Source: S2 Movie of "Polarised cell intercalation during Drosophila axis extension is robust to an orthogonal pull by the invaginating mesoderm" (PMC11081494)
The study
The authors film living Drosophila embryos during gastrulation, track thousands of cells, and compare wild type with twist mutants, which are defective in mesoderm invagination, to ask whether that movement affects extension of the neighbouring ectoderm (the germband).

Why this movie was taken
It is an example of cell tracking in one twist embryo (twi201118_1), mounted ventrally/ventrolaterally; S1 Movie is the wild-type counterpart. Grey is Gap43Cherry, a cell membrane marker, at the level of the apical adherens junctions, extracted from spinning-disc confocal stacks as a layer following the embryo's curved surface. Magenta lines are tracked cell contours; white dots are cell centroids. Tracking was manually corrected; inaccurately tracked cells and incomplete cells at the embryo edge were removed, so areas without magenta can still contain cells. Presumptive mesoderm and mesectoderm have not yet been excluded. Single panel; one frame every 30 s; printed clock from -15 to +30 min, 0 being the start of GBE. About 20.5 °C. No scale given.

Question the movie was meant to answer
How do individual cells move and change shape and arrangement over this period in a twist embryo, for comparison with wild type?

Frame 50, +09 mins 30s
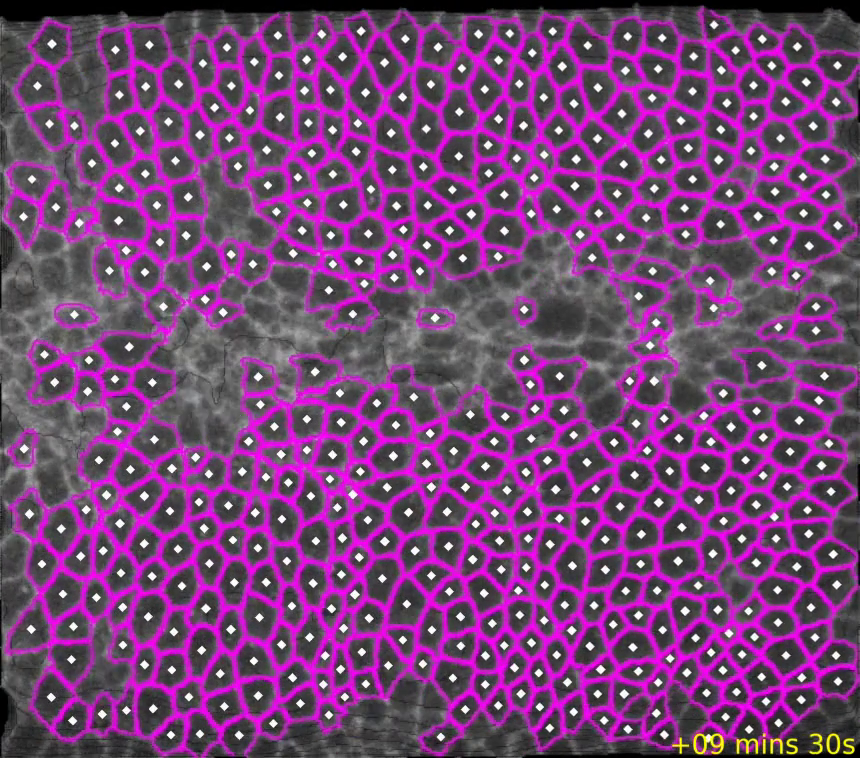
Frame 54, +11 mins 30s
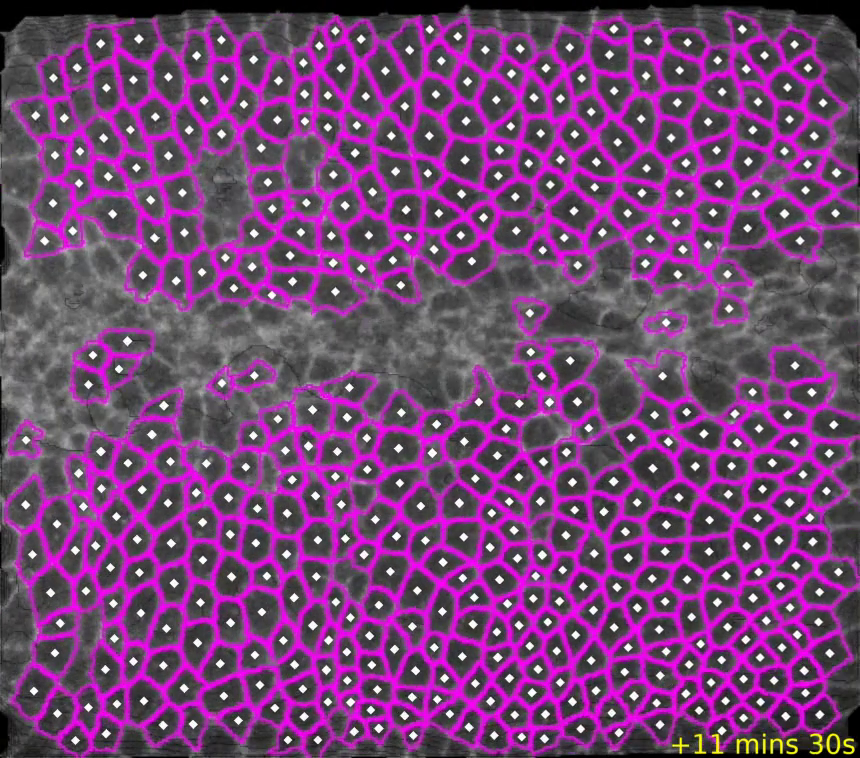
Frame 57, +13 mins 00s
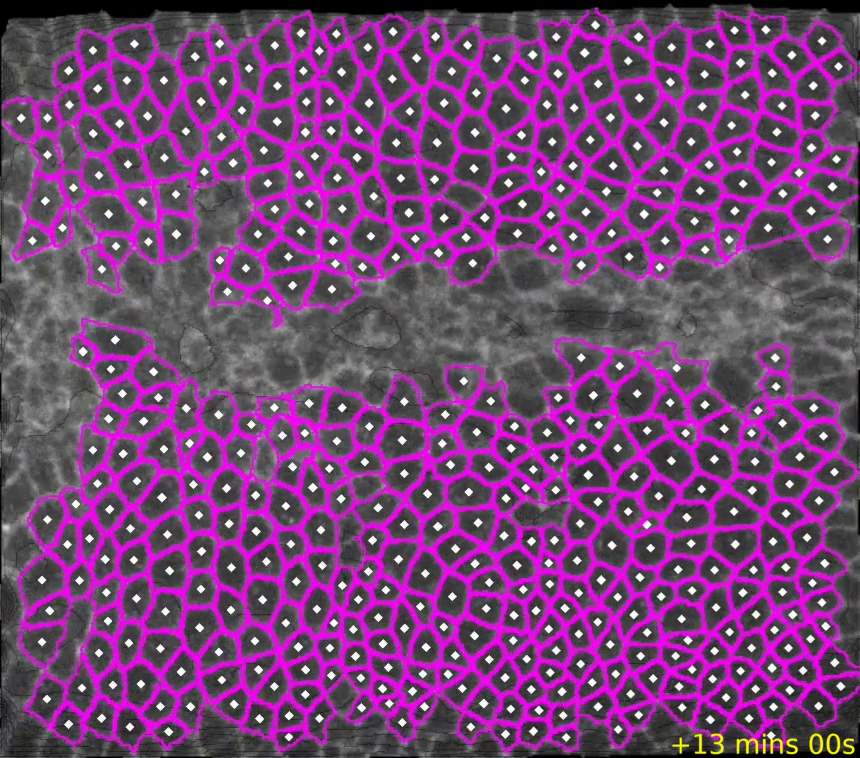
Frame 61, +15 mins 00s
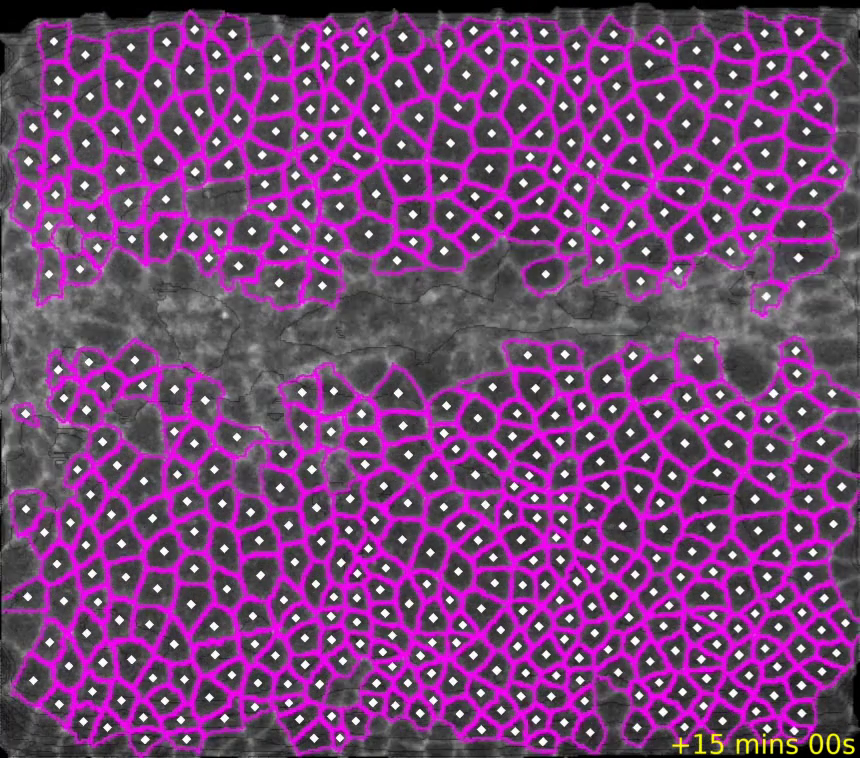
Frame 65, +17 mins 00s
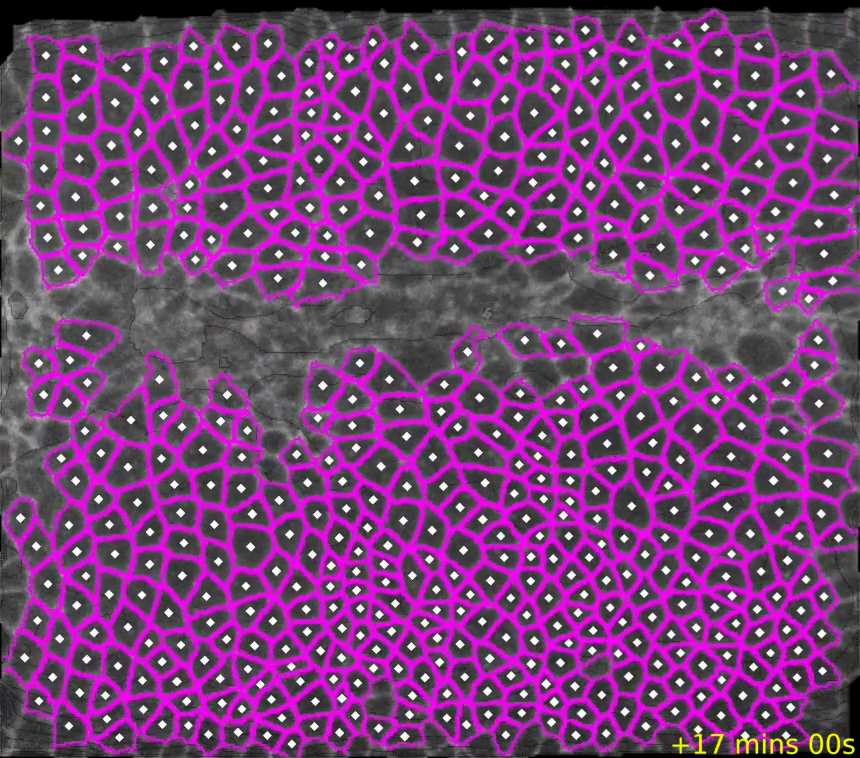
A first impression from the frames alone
Columns of small apices whose cells are short along the column, alternating with blocks of broad apices. Seen: from about +9.5 min columns of closely stacked centroids cross the flanks between blocks of larger apices and persist for over ten minutes. In close-up (about +15 to +25 min) many column cells are squat: short dorsoventrally and not narrowed head-to-tail. The earlier notes report the columns but not this cell shape. Established: myosin-rich cables form at parasegment borders and within parasegments in wild type. Inference: contraction along the column, such as a dorsoventral cable, would shorten cells in this direction. If so, segmental contractility survives without twist and divides extension into small-cell and broad-cell blocks.

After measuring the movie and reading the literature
Columns of small skin cells persist without twist
In one twist mutant and one normal fly embryo, back-to-belly columns of small-surfaced cells appear as the tissue lengthens and travel with it, but these cells are small in both directions rather than squat, and no extra myosin was detected in them.

What cannot be settled comes first. No movie carries a segment marker, there is one embryo per genotype, and regular spacing, the signature of segmentation, did not exceed shuffled cells. A segmental cause is therefore a hypothesis.

The early germband is divided into parasegments about 3.6 cells wide, with myosin-rich boundaries and internal stripes (established; PMC4915814). The first reader saw columns of small, squat cells in a twist embryo and proposed that cables shorten them.

The columns are real. I segmented the tracked outlines, removed smooth trends and asked whether a cell's size is predicted by its dorsoventral neighbours. It is not from -14 to +2 min, and it is from +9 to +18 min in four of four flanks in two embryos. In twist at +15 min, 84 of 114 column cells were below their flank's median area, against 36 of 114 block cells; in wild type 73 of 115 against 49 of 115. The columns belong to cells: tagged cells stay small, the image positions they leave do not. The profiles of the two flanks also match in both embryos, at a small offset.

They are not a twist trait, since the wild-type embryo has them too, more weakly at +15 min.

The shape claim fails. Squat cells are no commoner in columns: 51 of 114 against 60 of 114 in blocks in twist, 29 of 115 against 41 of 115 in wild type. Column cells are shorter in both directions. Squat cells form columns of their own without a fixed relation to the small-cell columns, and the smallest individual cells in the broad twist flank are slightly squatter, which may explain the close-up impression.

The cable explanation is unsupported. Myosin from the same embryo registers to half a pixel. Dorsoventral junctions of column cells showed no significant excess in 12 comparisons and a deficit in two; other myosin differences were scattered and mixed in sign. Maximum projections could hide weak cables.

What differs in twist is mainly enlargement: from +1 to +15 min, 66 of 77 tracked block cells grew, against 24 of 62 column cells. In the narrow flank column cells kept their area; in the broad flank they shrank about 10%, so some constriction remains possible there. The authors attribute the average area rise to endoderm pull; that columns resist it is my inference.

The source paper shows averages that would blur such columns. I found no report of them in a limited open-access search. The decisive test maps tracked area onto Even-skipped or Engrailed stripes in several embryos of each genotype.

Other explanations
1. DV myosin cable shortening column cells, about 8%. Against: not squat (counts above); DV-junction myosin shows no excess in columns in 12 of 12 comparisons at p<0.05, and is lower in 2 (twist bottom, p 0.017, 0.0094). Control: the assay recovers DV over AP junction excess (1.2-1.4 vs 1.0-1.3). For: twist bottom area and DV-myosin profiles do covary, but positively (r 0.48), while wild-type bottom is negative (-0.35, the direction a cable predicts). Limit: maximum projection; binned DV myosin showed no columns above shuffles in either embryo, so known cables are not resolved this way and weak ones are not excluded.
2. Medial constriction, about 10%. Against: medial myosin differs at p<0.05 in 1 of 12 (wild-type bottom +12, +0.033). For: AP-junction myosin is higher in columns at p<0.05 in 3 of 12 (and lower in 1). Most twist column cells do not shrink in the top flank (13/26 grew), but 25/36 shrank in the bottom, so modest constriction there remains possible.
3. Row-to-row mechanical heterogeneity without segmental identity, about 30%. For: no significant periodicity; blocks swell when AP stretch peaks. Against: recurrence in wild type and matching flanks.
4. Projection, focus or tracking artefact, about 5%. Against: trends removed, myosin registers to 0.5-0.6 px, early frames negative.

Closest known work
Nearest paper opened: PMC4915814 (Tetley 2016, keyword passages). Same: wild-type germband, parasegments 3.6 cells wide, three stripes with myosin-rich boundaries. Different: myosin and intercalation by AP position; no apical area columns in the passages read. Left as new: area columns in these two embryos, their presence in a twist mutant, and unequal enlargement.
PMC4636290 (Lye 2015, passages): endoderm pull raises apical area; offers a driver; no segmental area pattern in passages matched.
PMC11034934 (review): striped receptors; my area and periodicity terms did not match.
PMC9687003 and PMC10881190: abstract openings only. Searches (18, 19, 26, 27, 30, 31, 34, 35) cover open-access titles and abstracts only.

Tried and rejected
Squat shape as the hallmark: rejected. DV-junction and medial myosin as local cause: no consistent effect, mixed signs. Regular spacing: autocorrelation not above shuffles. Fixed offset between area columns and the separate aspect-ratio columns (leave-one-out r 0.13-0.32 twist, 0.21-0.46 wild type): inconsistent between flanks. Image-fixed pattern: rejected. Wild-type bottom paired growth: 6 cells per class, uninformative. Trough tracker and followed cells disagree on spacing in twist top, unresolved. Not runnable here: Engrailed/Even-skipped marker, more embryos per genotype, surface-level myosin.

